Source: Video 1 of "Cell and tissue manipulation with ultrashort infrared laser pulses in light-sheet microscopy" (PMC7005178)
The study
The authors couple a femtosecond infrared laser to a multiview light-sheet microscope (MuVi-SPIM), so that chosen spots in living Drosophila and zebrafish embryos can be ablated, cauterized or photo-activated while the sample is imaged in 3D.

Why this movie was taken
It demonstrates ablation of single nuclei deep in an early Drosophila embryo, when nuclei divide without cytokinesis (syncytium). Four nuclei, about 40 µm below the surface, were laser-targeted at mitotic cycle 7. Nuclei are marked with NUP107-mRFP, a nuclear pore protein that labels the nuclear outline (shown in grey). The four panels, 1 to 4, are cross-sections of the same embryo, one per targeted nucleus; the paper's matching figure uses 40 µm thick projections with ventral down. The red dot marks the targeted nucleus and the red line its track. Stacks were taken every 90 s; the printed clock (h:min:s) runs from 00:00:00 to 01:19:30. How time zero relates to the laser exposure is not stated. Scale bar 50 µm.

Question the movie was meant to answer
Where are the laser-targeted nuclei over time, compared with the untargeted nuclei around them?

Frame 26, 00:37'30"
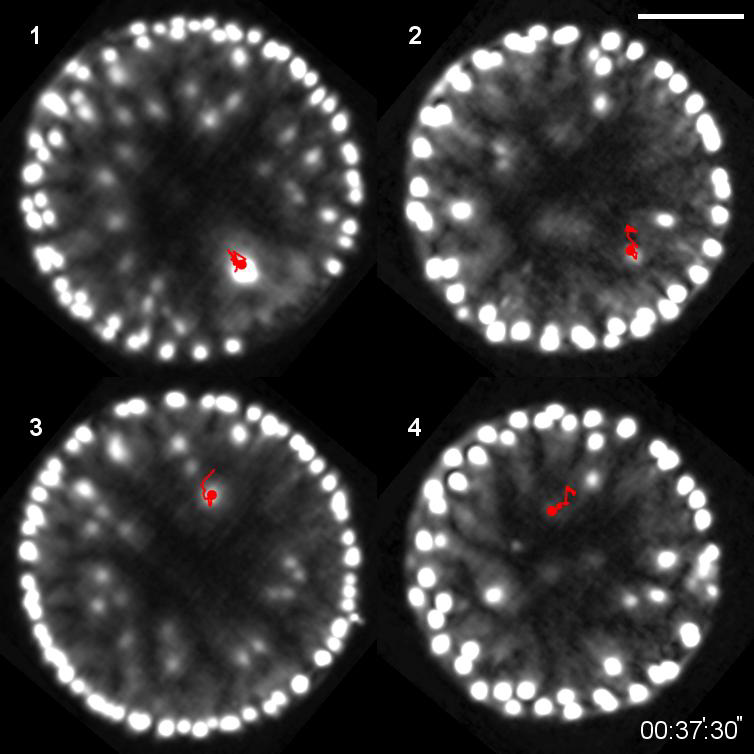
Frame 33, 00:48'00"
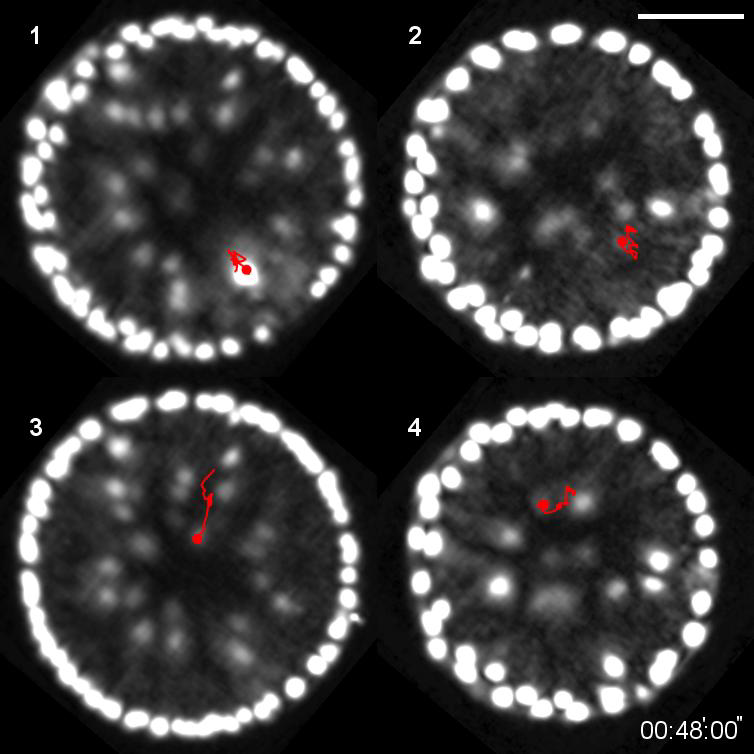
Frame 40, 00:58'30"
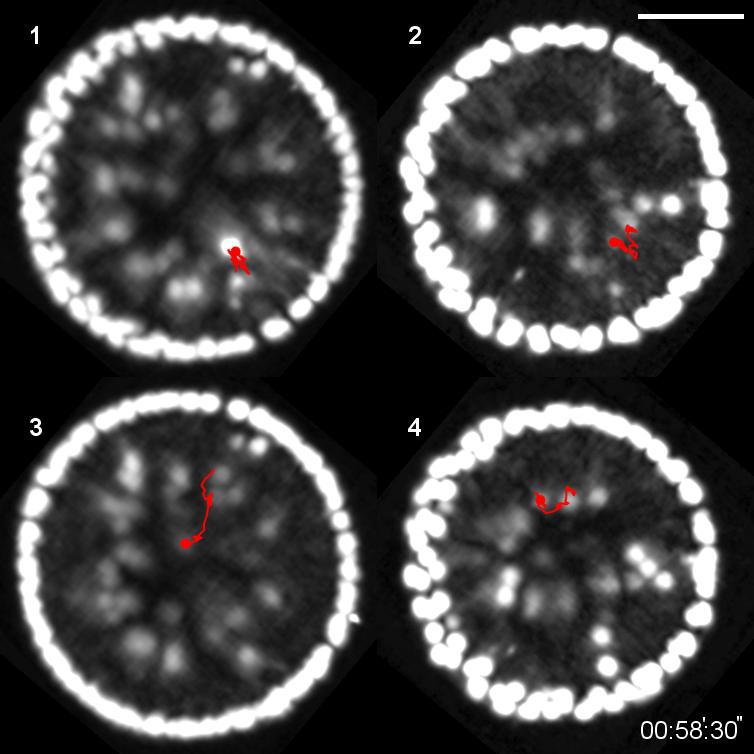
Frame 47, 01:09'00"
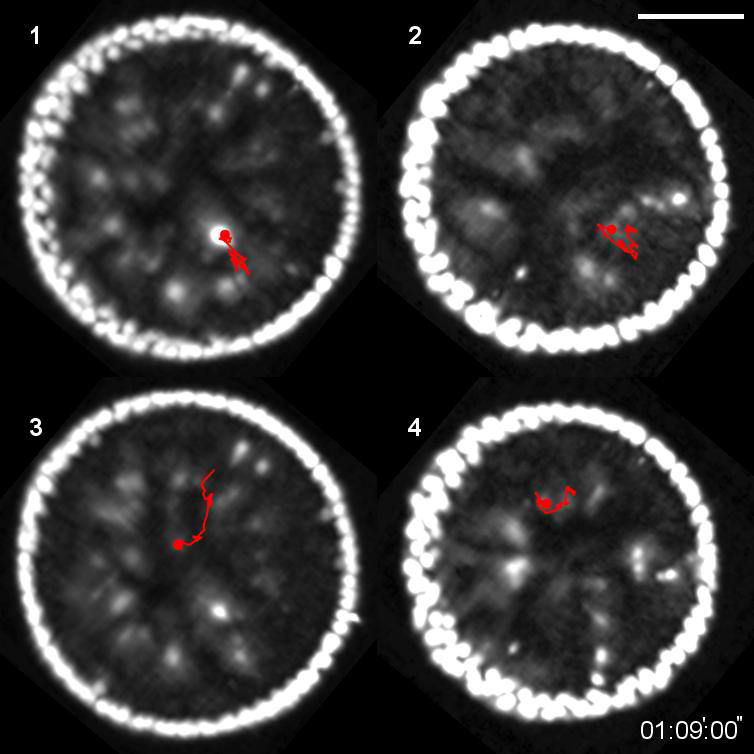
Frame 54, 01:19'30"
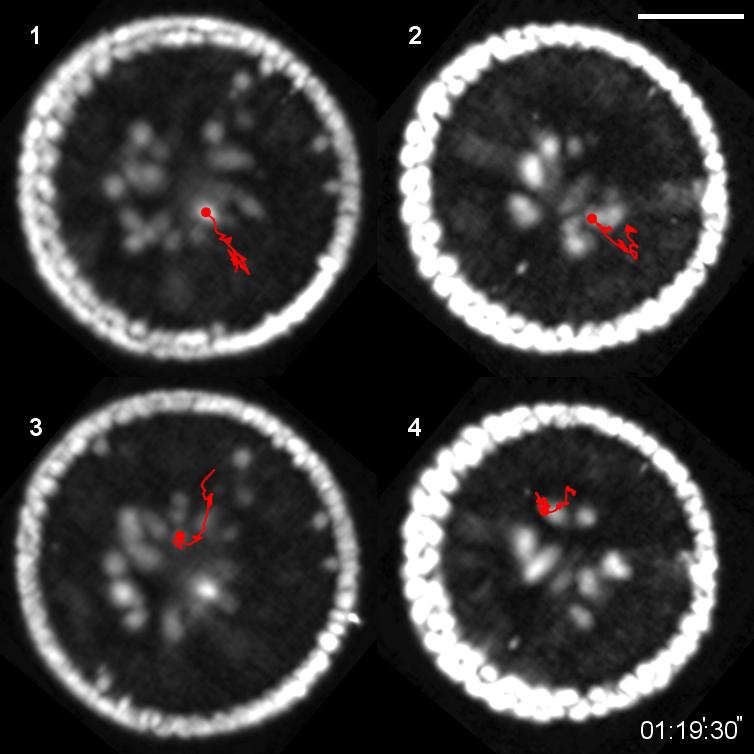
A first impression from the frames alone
Two apparent sister nuclei at different depths behave differently at the next mitosis: the inner one blurs without splitting, the outer one splits and re-merges. Seen: a radial pair appears at 51'00" and separates to roughly 18 µm by about 60'. At 64'30" the outer member is still compact while the inner one has become diffuse. At 67'30"-69'00" the outer one is two small compact spots; the inner stays a smear. By 73'30" the outer spots have become one body, which then moves inward. Known: yolk nuclei leave the division cycle around this stage. Inference: loss of division competence may be set locally by depth, for example distance from the cortex or centrosome state, since the two probably share a birth time. The outer nucleus may show an intermediate state: it starts to separate, then collapses. This is more specific than 'interior nuclei separate poorly'.

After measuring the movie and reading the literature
Deep embryo nuclei part, then come back together
In one fly embryo, a nucleus stranded below the surface parts into two bodies about 12 µm apart during a division and within minutes is again a single unresolved body that sinks inward, whereas its presumed deeper sister only fades and re-forms.

What cannot be settled comes first. Fusion, sisterhood in 3D and the effect of laser exposure cannot be tested with this movie, and the proposed role of depth did not pass a test: over ten hand-picked interior divisions the persisting ones were only weakly shallower (18 of 24 pairs, p = 0.26).

Most nuclei of the early fly embryo move to the surface; those left inside become yolk nuclei. The movie follows laser-hit nuclei, but unmarked interior nuclei are seen dividing too.

The reader's sequence is in the pixels. At 51'00" one isolated nucleus 21-24 µm below the surface becomes two, which move 25 µm apart by 63'. At the next mitosis, in step with the surface ring, the outer one becomes two clear spots 9.6, 11.5 and 11.7 µm apart, closes to 8.3 µm and is one unresolved body by 73'30". It turns sideways and sinks from 29 to 48 µm deep. The inner one, at 42-47 µm, loses about half its signal and returns as a streak, then a heart-shaped body. It therefore did more than blur, and a split along the viewing axis would be hidden.

Of ten interior divisions followed in this one embryo, five part and rejoin, four stay apart and one shows no clear split. Only three of the five rejoining cases part widely (12-16 µm); the other two show lobes 4.5-6.6 µm apart and descend from nuclei already counted. One pair that stayed apart also closed from 16.6 to 9.9 µm without merging, so approach alone does not mean rejoining.

Does depth decide? At the 67' mitosis five nuclei rank by depth, but only one of them persisted. At 51', nuclei 27 and 29 µm deep behaved oppositely, and at 36' a nucleus 34 µm deep divided well. Cycle number or local position may matter as much.

The single late body could be a fused nucleus or two touching ones; bright pixels are saturated and the view is a 40 µm projection. Spindle or centrosome failure is inference.

The source paper says only that leftover nuclei return to the yolk. Its Figure 2 skips the key minutes, and its supplementary figure is code. The nearest opened paper reports fusion between different nuclei at the surface of mutant embryos. From memory, older work on yolk spindles makes failed yolk divisions expected. I file this as a real, live example of a probably known behaviour; the original 3D stacks and unexposed embryos with chromosome and spindle markers would decide the rest.

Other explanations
1. Contact or overlap in the 40 µm projection, no fusion: about 45-55%. For: elongated, weakly two-lobed body at f51 and f54, saturation. Chance overlap alone is less likely, since the approach is smooth and follows the split.
2. Members are not sisters: 10-15%. Against: one isolated mother divides at f34-35.
3. Inner nucleus split unseen, faintly or along the viewing axis: about 30%. For: heart shape at f50, faint spot at f49.
4. Laser or light damage: 10-15%. The nuclei are not marked as targets; no unexposed control.
5. Ghost doubling from joining sequential stacks (two views per 90 s), focus or display: under 5%. Two spots persist three to four frames with a clear valley, and neighbours are sharp.
6. Cycle number or local position, not depth, sets outcome: about 50%. For: 1 of 1 stays apart at 36', 2 of 4 at 51', 1 of 5 at 67'; and the 27 versus 29 µm contrast. Too few to separate from depth.
7. Nuclear fallout as in mutants: similar sinking, but this nucleus was already below the surface layer.

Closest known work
- PMC5374399 (passages read), nearest opened: live fusion of different nuclei at the surface of maternal-haploid embryos; no failed sister separation found, and no collisions in wild type at cycles 11-13. Same: nuclei join during syncytial mitosis. Differs: here presumed sisters, interior, and fusion unproven.
- PMC3616919 (passages read): about 100 yolk nuclei stay in or return to the interior. Same population, no mitotic outcome in the passages read.
- PMC9259616 (passages read): nuclei left behind as yolk nuclei; background.
- PMC3566930 (passages read): abnormal nuclei fall into the yolk in mof embryos; similar fate, different origin.
- PMC9910410 (passages read): nuclear fusion in parthenogenetic embryos; analogy only.
- From memory, not opened and not found: Foe & Alberts 1983 and Riparbelli & Callaini 2003 on yolk nuclei and yolk spindles. As recalled, they make failed yolk divisions expected.
Left as new, if anything: the live time course of parting and return in a few interior nuclei.

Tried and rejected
- Depth rule: 18 of 24 pairs, p = 0.26; not supported. My earlier 'failure zone moves outward' claim is dropped.
- Summed signal as a fusion test: saturated.
- First depth fits: biased; replaced by a check.
- Panels 2 and 3 as independent repeats: not counted, sections may overlap.
- Movie 5 as control: unsuitable.
- Ten literature searches found no live description of yolk nuclei parting and rejoining.

